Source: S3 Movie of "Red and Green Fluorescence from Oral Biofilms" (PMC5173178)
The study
The authors grow mixed-species biofilms from human donors' saliva in the channels of a microfluidic flow system (BioFlux) and follow biomass and natural red and green fluorescence under blue-violet light. Medium with serum simulates gingivitis conditions; medium with sucrose simulates caries conditions.

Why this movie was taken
It is the typical example for sucrose without oxygen, green channel. Saliva was left in the channel for 1 h at 37°C so microbes could attach; artificial saliva medium with 0.2% sucrose then flowed through at 0.5 dyn/cm2, under anaerobic conditions. Single view, 20x objective: brightfield in grey, green autofluorescence overlaid (excitation 405 nm, emission 520 nm; no dye or label added). Brightness and contrast were adjusted for display. The methods give one image every 10 min for 12 h, but the file has 121 frames, so the exact interval is uncertain. No clock or scale bar is printed; the donor is not stated.

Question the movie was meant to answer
How does material in the channel change over time under these conditions, and where and when, if at all, is green autofluorescence seen?

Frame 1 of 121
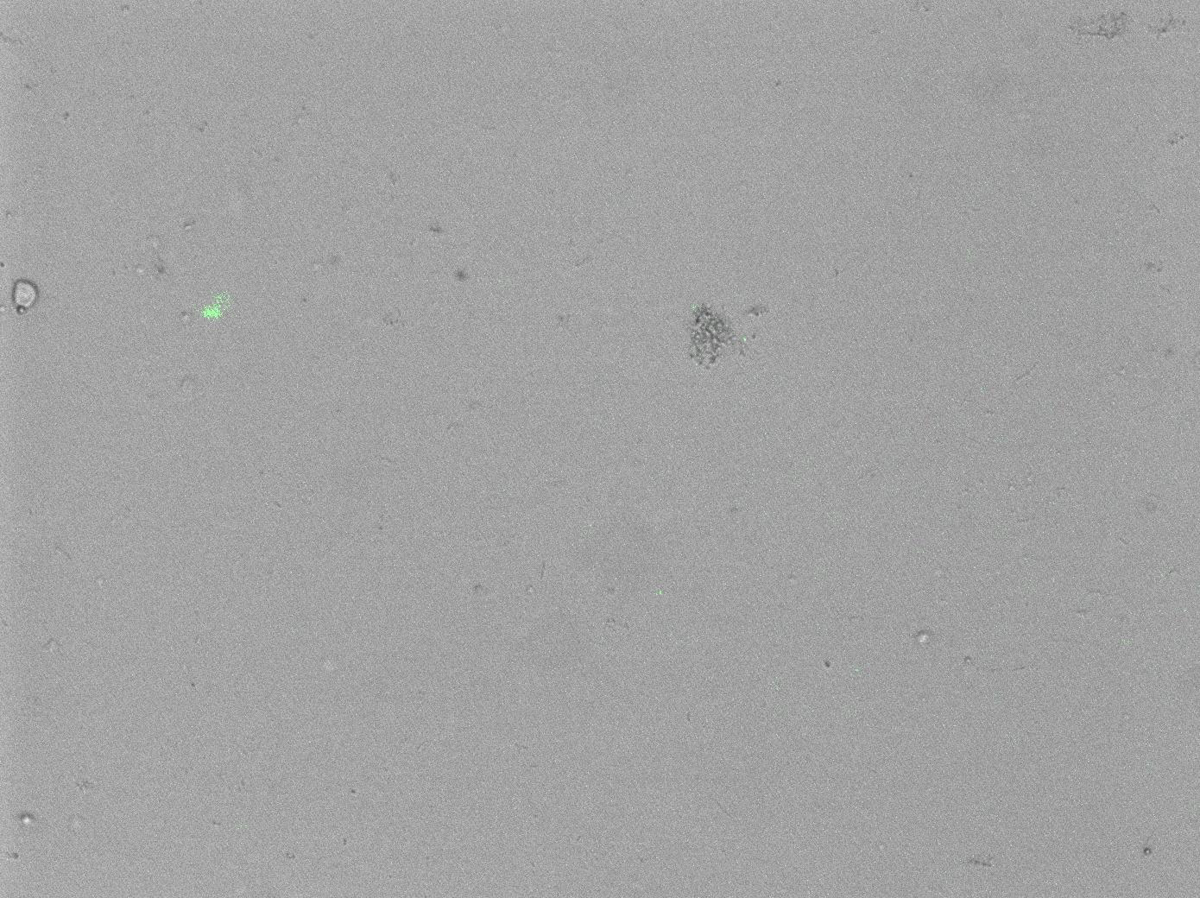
The channel holds a newly seeded oral community: bacteria from one donor's saliva, probably with some host cells and debris, that stuck to the surface during the hour without flow. In dental plaque, streptococci and other early colonisers bind salivary glycoproteins through adhesins, then divide and recruit partners by coaggregation. Sucrose gives them two advantages: they ferment it to lactate and other acids without needing oxygen, and the glucosyltransferases of some streptococci build sticky glucans from it, which hold cells together against shear. The film asks whether these founders become a biofilm, and whether that biomass emits its own green light. With no dye added, such light could come from oxidised flavins or other metabolites, or from host material; flavins lose most of this emission when reduced, so anaerobic conditions could keep it low.

At present the community is at the attachment stage. Most of the surface is bare, with scattered specks the size of single cells or small groups, and one granular aggregate that probably arrived as a salivary clump, since there has been little time to grow it. Green emission comes mainly from one small patch away from that aggregate, which is itself almost dark apart from tiny points at its edge. Fluorescence therefore does not simply follow biomass; the patch may be a pigmented or flavin-rich deposit, or host debris.

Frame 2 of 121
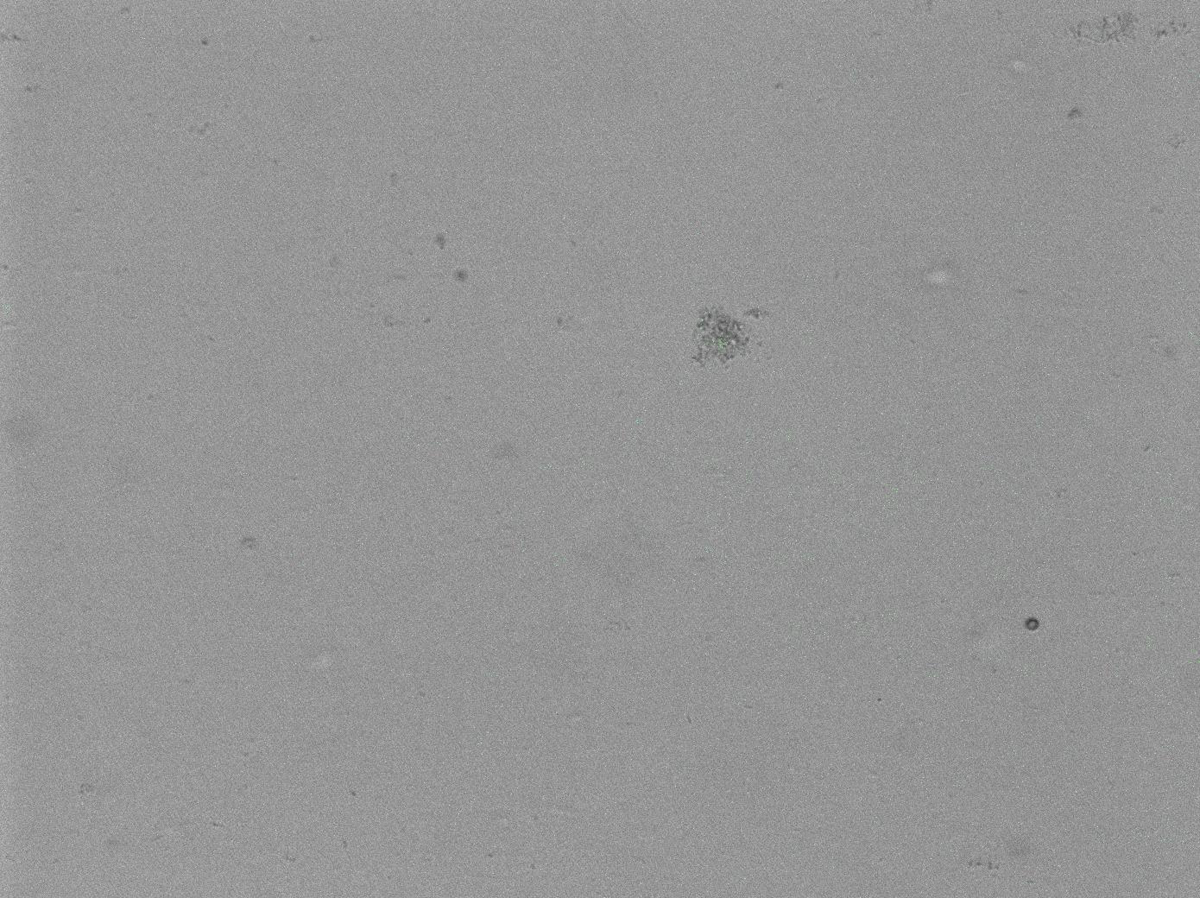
The community is being sorted by adhesion, with no clear growth yet. Many loose specks have left the surface, as has the rounded body at the side of the view, probably a host cell, while the central aggregate and the patchy cluster in the upper corner hold on. The likely cause is medium flow pulling away whatever lacked enough adhesin bonds; in other flow systems, cells anchored at many points resist such shear best. The aggregate's outline has shifted slightly relative to the small clump beside it, so its outer cells probably yield or rearrange while its base stays fixed. A few new particles, some out of focus, suggest that material is still drifting through or landing.

The brightest green source has gone too, so my earlier "deposit" reading looks wrong: it was more likely loosely held or passing material, although bleaching cannot be excluded. Faint green points now lie within the aggregate, too weak to show that these bacteria have begun making a fluorophore.

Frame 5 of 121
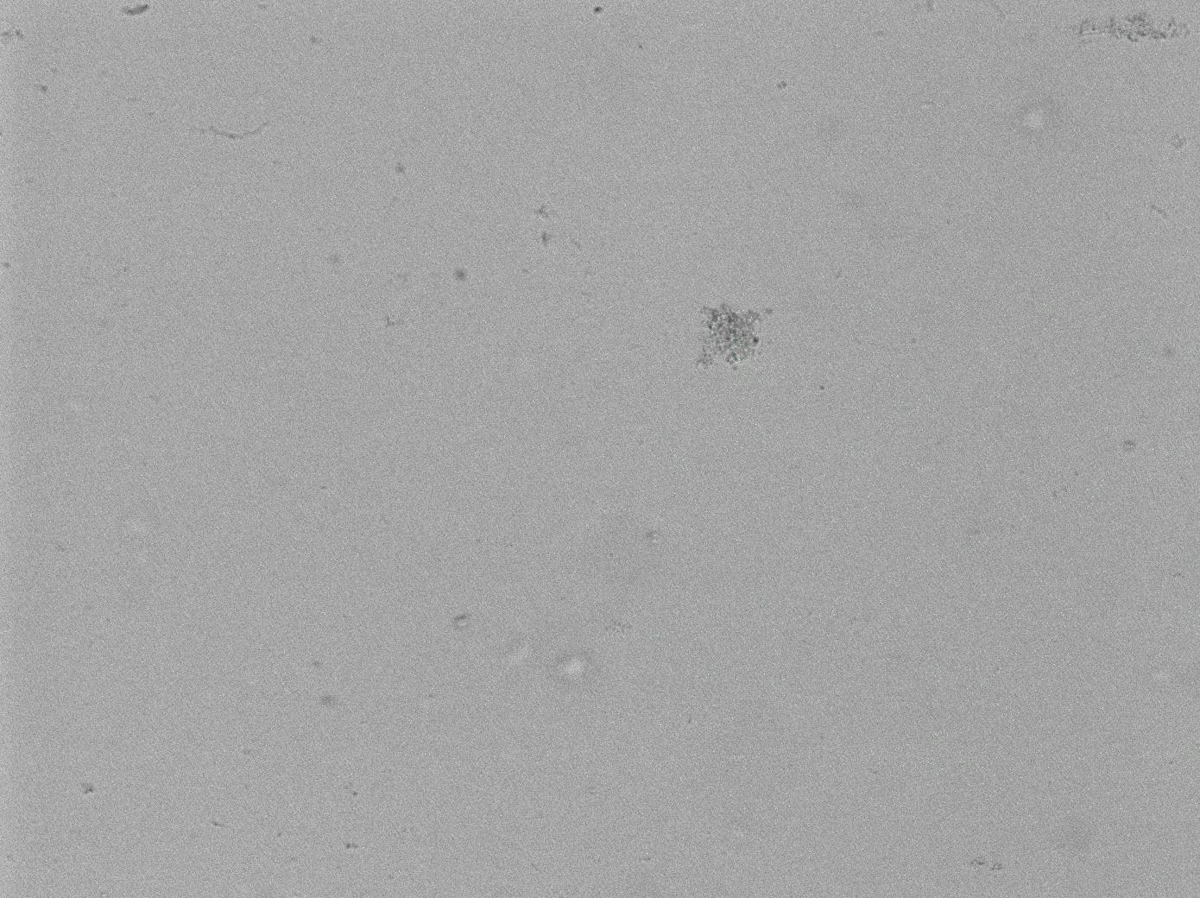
The community is still exchanging material with the flow, while its attached clusters start to tighten. A thin, curved thread lodges on the surface upstream or downstream of the aggregate (flow direction is unclear) and stays. It appears fully formed between two frames, so it was caught rather than grown; it could be a bacterial filament, a chain of cocci or a mucin strand. Other particles, including a dark rounded body, stay only briefly.

The central aggregate creeps toward the small clump beside it, and the gap largely closes while nearby specks hold still. My "base stays fixed" reading was therefore too firm: its contacts probably slip or re-form under shear. The corner cluster looks denser and more continuous, through packing, capture or early division; glucan could help, but is not visible here.

A bright green point flashed beside a speck and both were gone one frame later, which favours passing material over bleaching. The aggregate's own green points remain near background, so no sustained green emission has begun.

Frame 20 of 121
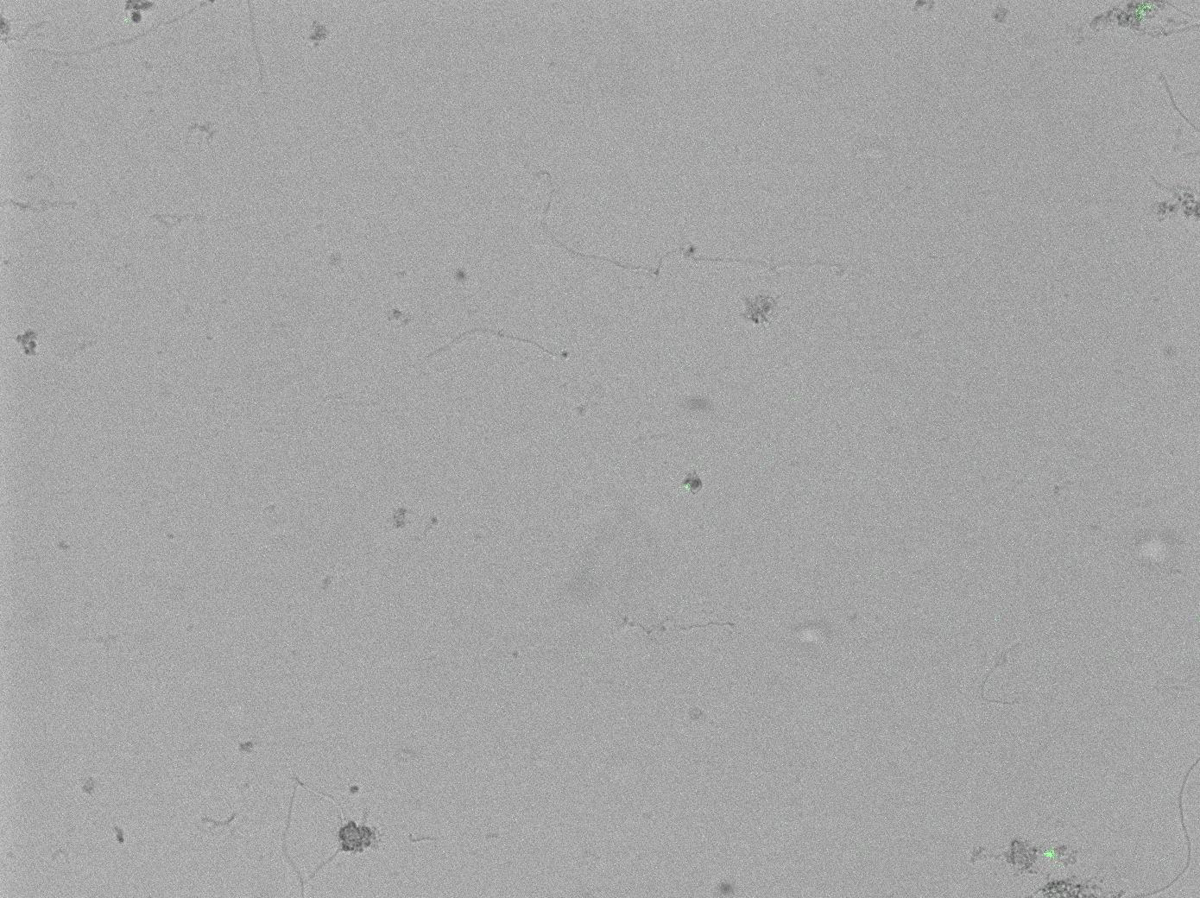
The community has shifted from sorting by adhesion to growing in place. The central aggregate, seemingly the most secure biomass, broke away almost whole early in the interval, so its creep was probably failing anchorage. Two residues stayed behind and enlarged steadily, until the lower one was also lost; regrowth and shear are competing. The lower-left cluster thickened progressively from a speck into a compact colony, which points to division more than capture, probably fed by sucrose fermentation.

Specks also extended into long, curving threads over successive frames, likely streptococcal chains or filamentous bacteria. The earlier thread also lengthened before it vanished, so it was probably a living filament rather than mucin.

The brightest emission so far belonged to a visitor: a large curved flake with dark granules attached, present in only one frame, probably host or food debris carried past. Resident green is now persistent but local. A dark body carrying a green point slid along the surface, and the lower-right cluster kept its spot, while the equally dense lower-left colony stays dark. This suggests that particular cells or trapped host material emit, not biomass generally.

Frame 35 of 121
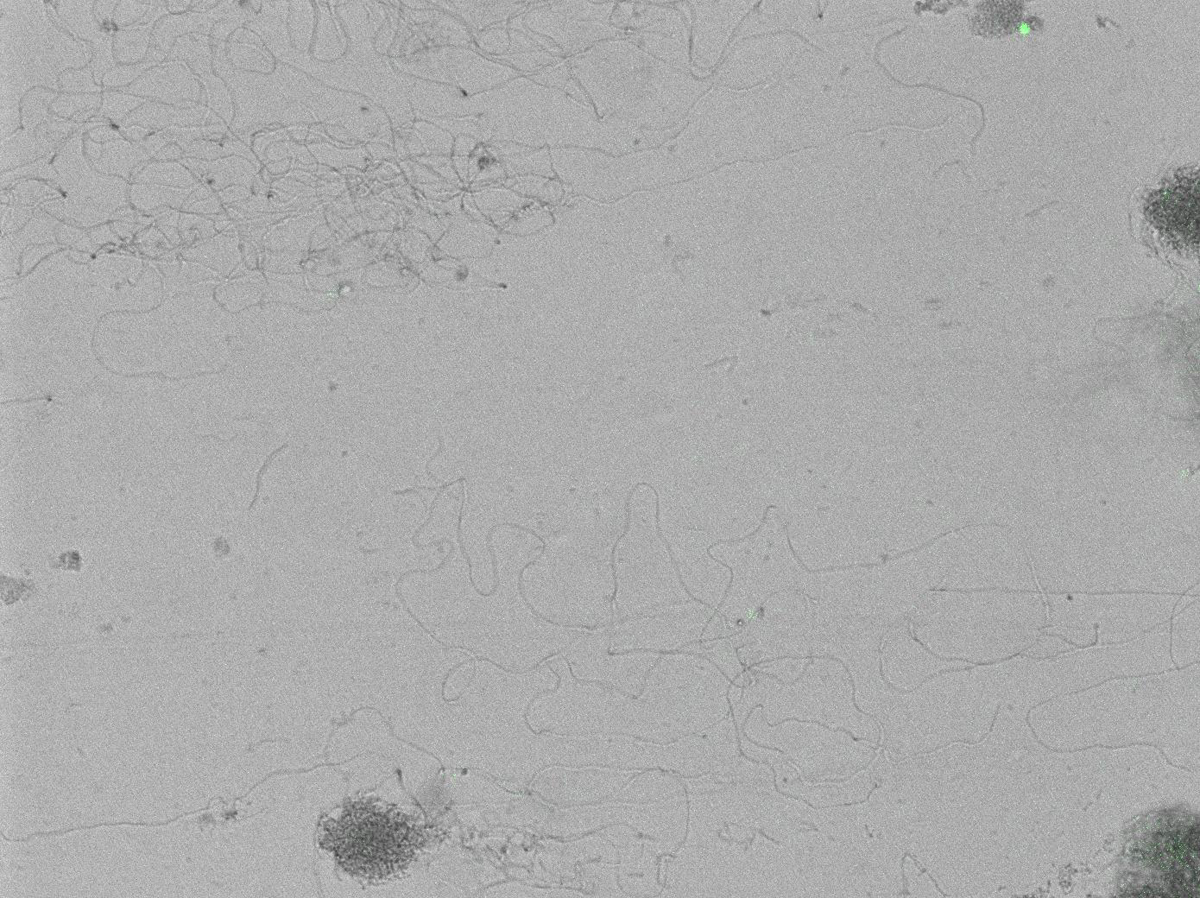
The community is growing by two routes, and shear still decides what stays. Filaments elongate into long strands, then into a looping mesh on one side of the channel. Early strands often lie straight and parallel, as if drawn out by flow, while many later ones wind and fold. Division along pinned chains could cause this buckling, though capture of drifting strands probably contributes. Streptococcal chains remain plausible.

Partway through, a widespread loss strips the central residue and the sliding body, and leaves the lower-left colony paler and thinner. That colony then quickly becomes dense again, ending nearly three times its starting width; surviving anchored cells probably divide and may recapture neighbours. The other dense colonies also expand.

The green points I called persistent mostly vanished, some with their carriers. A new bright point now sits beside the upper cluster, and the right-hand colonies show faint, diffuse green. This may be early biomass-linked emission, but the dense lower-left colony remains dark, so biomass alone is still insufficient.

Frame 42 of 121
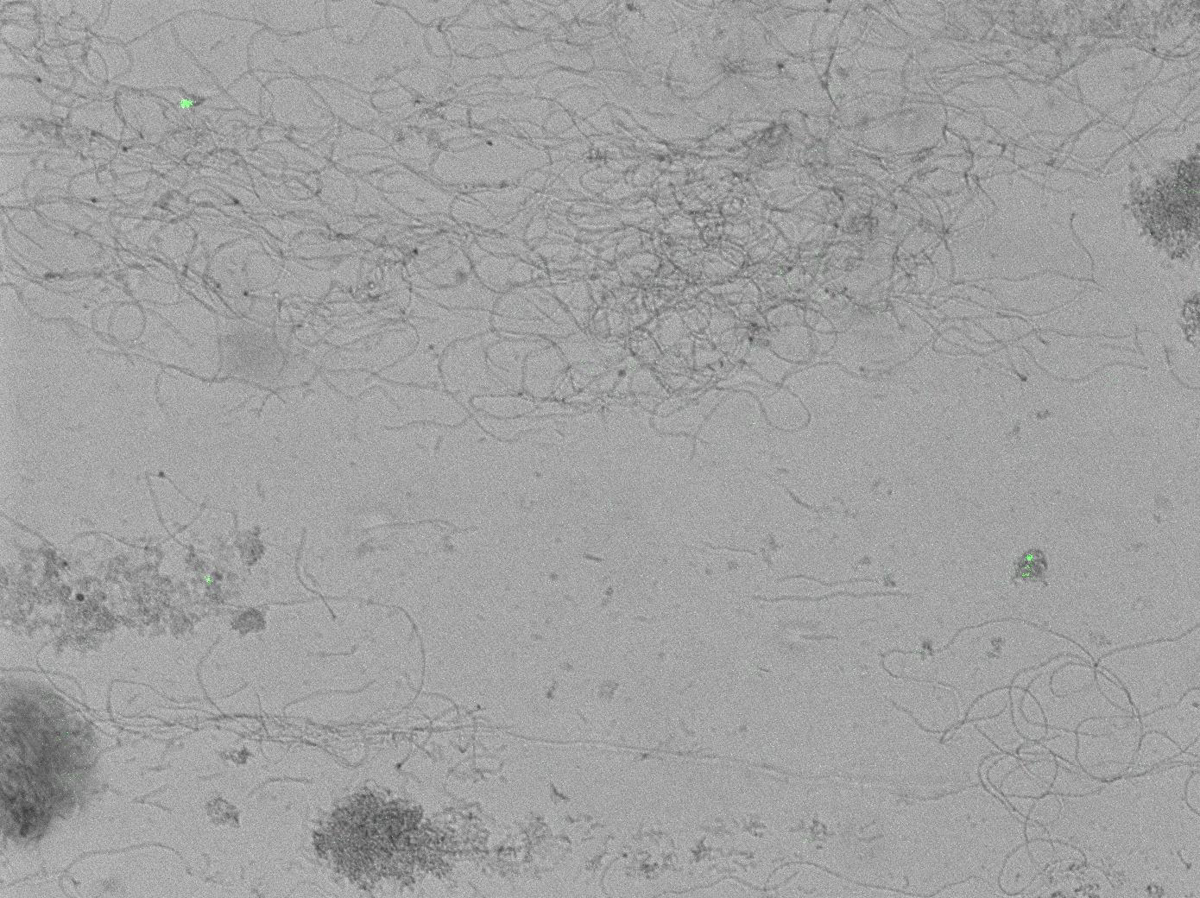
The filament mesh now behaves as a living net that both grows and yields. Its strands multiply and loop more tightly, probably by division along pinned chains, while its dense knot creeps the same way that the lower-left colony's growing tail trails. Flow therefore probably runs in that direction, and the tail may be shed cells that lodge and divide. Small clumps beside the mesh hold still, so the net slides or stretches over a surface where other cells remain anchored.

A green-speckled cloud and a bright body enter with the mesh, travel the same way for a few frames, then vanish. These are imported sources, perhaps host cells or pigmented bacteria, not newly made biofilm signal. The right-edge colony differs: it stays in place, and its faint diffuse green roughly doubles as it grows denser. The compact colony becomes nearly as dense but gains far less.

That ends with a second abrupt detachment: the lower-right colony goes, and the lower-left and right-edge colonies pale and thin. Granular biomass and a thick, defocused mass arrive, possibly fragments torn loose elsewhere. The right-edge green falls almost to nothing as its biomass goes, so weak emission did accompany resident growth there, though not equally in every colony.

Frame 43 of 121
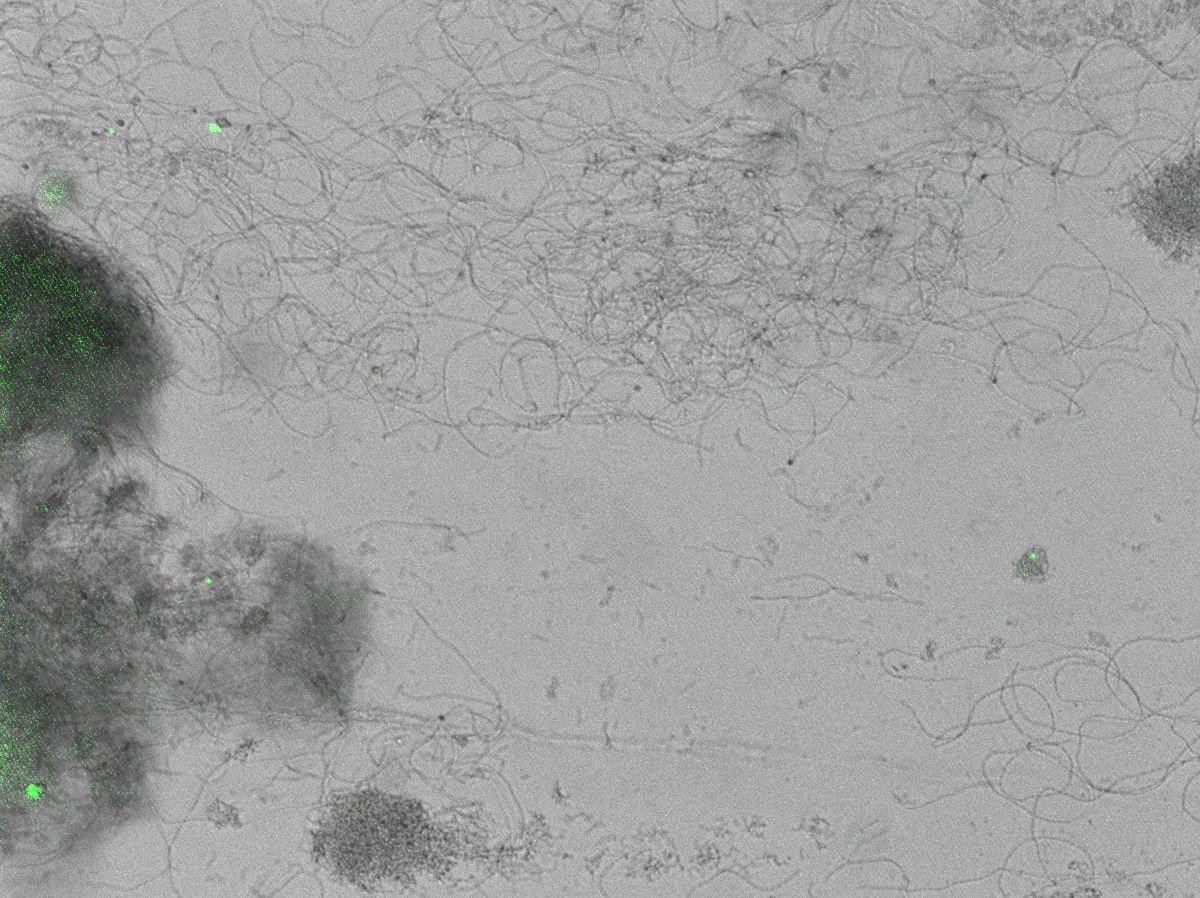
A large piece of already built biofilm has probably drifted in from upstream and snagged here. Thick, fibrous lobes cover much of the left side within one frame, far faster than division could make them, and they enter from the side expected to be upstream. The smaller defocused mass seen earlier was probably its leading part. The granular cluster's clumps and green point stay in place beneath or within the newcomer, so the residents were overlaid rather than swept off. Filaments skirt the lobes and may tether them, while the mesh alongside has rearranged its loops, as a flexible net would under altered drag.

This mass gives the broadest green emission so far, diffuse through the thickest lobes and with a few bright points. Depth may simply stack enough weak emitters, perhaps flavins, to exceed the display threshold. The downstream lobe is only faintly green and the compact lower colony stays dark, so thickness, composition or metabolic state could matter. The link to biomass gains support, but in imported material.

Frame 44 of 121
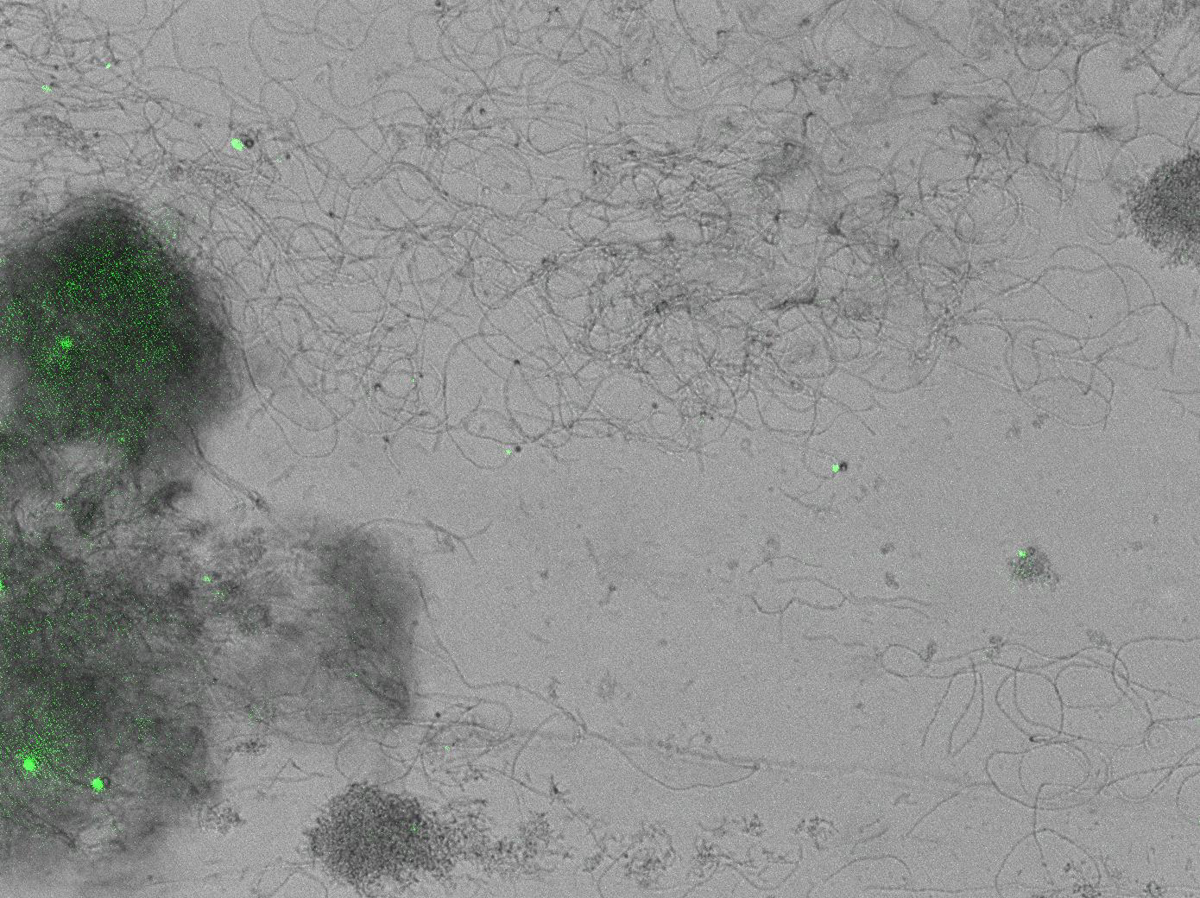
The imported biofilm is still moving: its thick lobes creep downstream, so "snagged" was too strong. The upper lobe and the bright body embedded in the lower lobe advance by similar amounts, while the downstream lobe moves less, so the mass probably compresses or deforms against local drag. Cables of filaments at its margin shift with it and may tether it. The granular cluster's green point hardly moves beneath or beside it, and the lower-left colony also holds, so firmly anchored residents resist both flow and contact.

Diffuse green follows the upper lobe and fills its thick core more than its thin rim, which favours stacked weak emitters. More of that core has simply entered view, so new fluorophore synthesis is not needed, and the compact lower-left colony stays almost dark. Separately, several sharp green points pair with small dark round bodies among the filaments, at a similar offset that channel misalignment could cause. These bodies are probably discrete emitters, perhaps host-derived or pigmented, caught on the mesh.

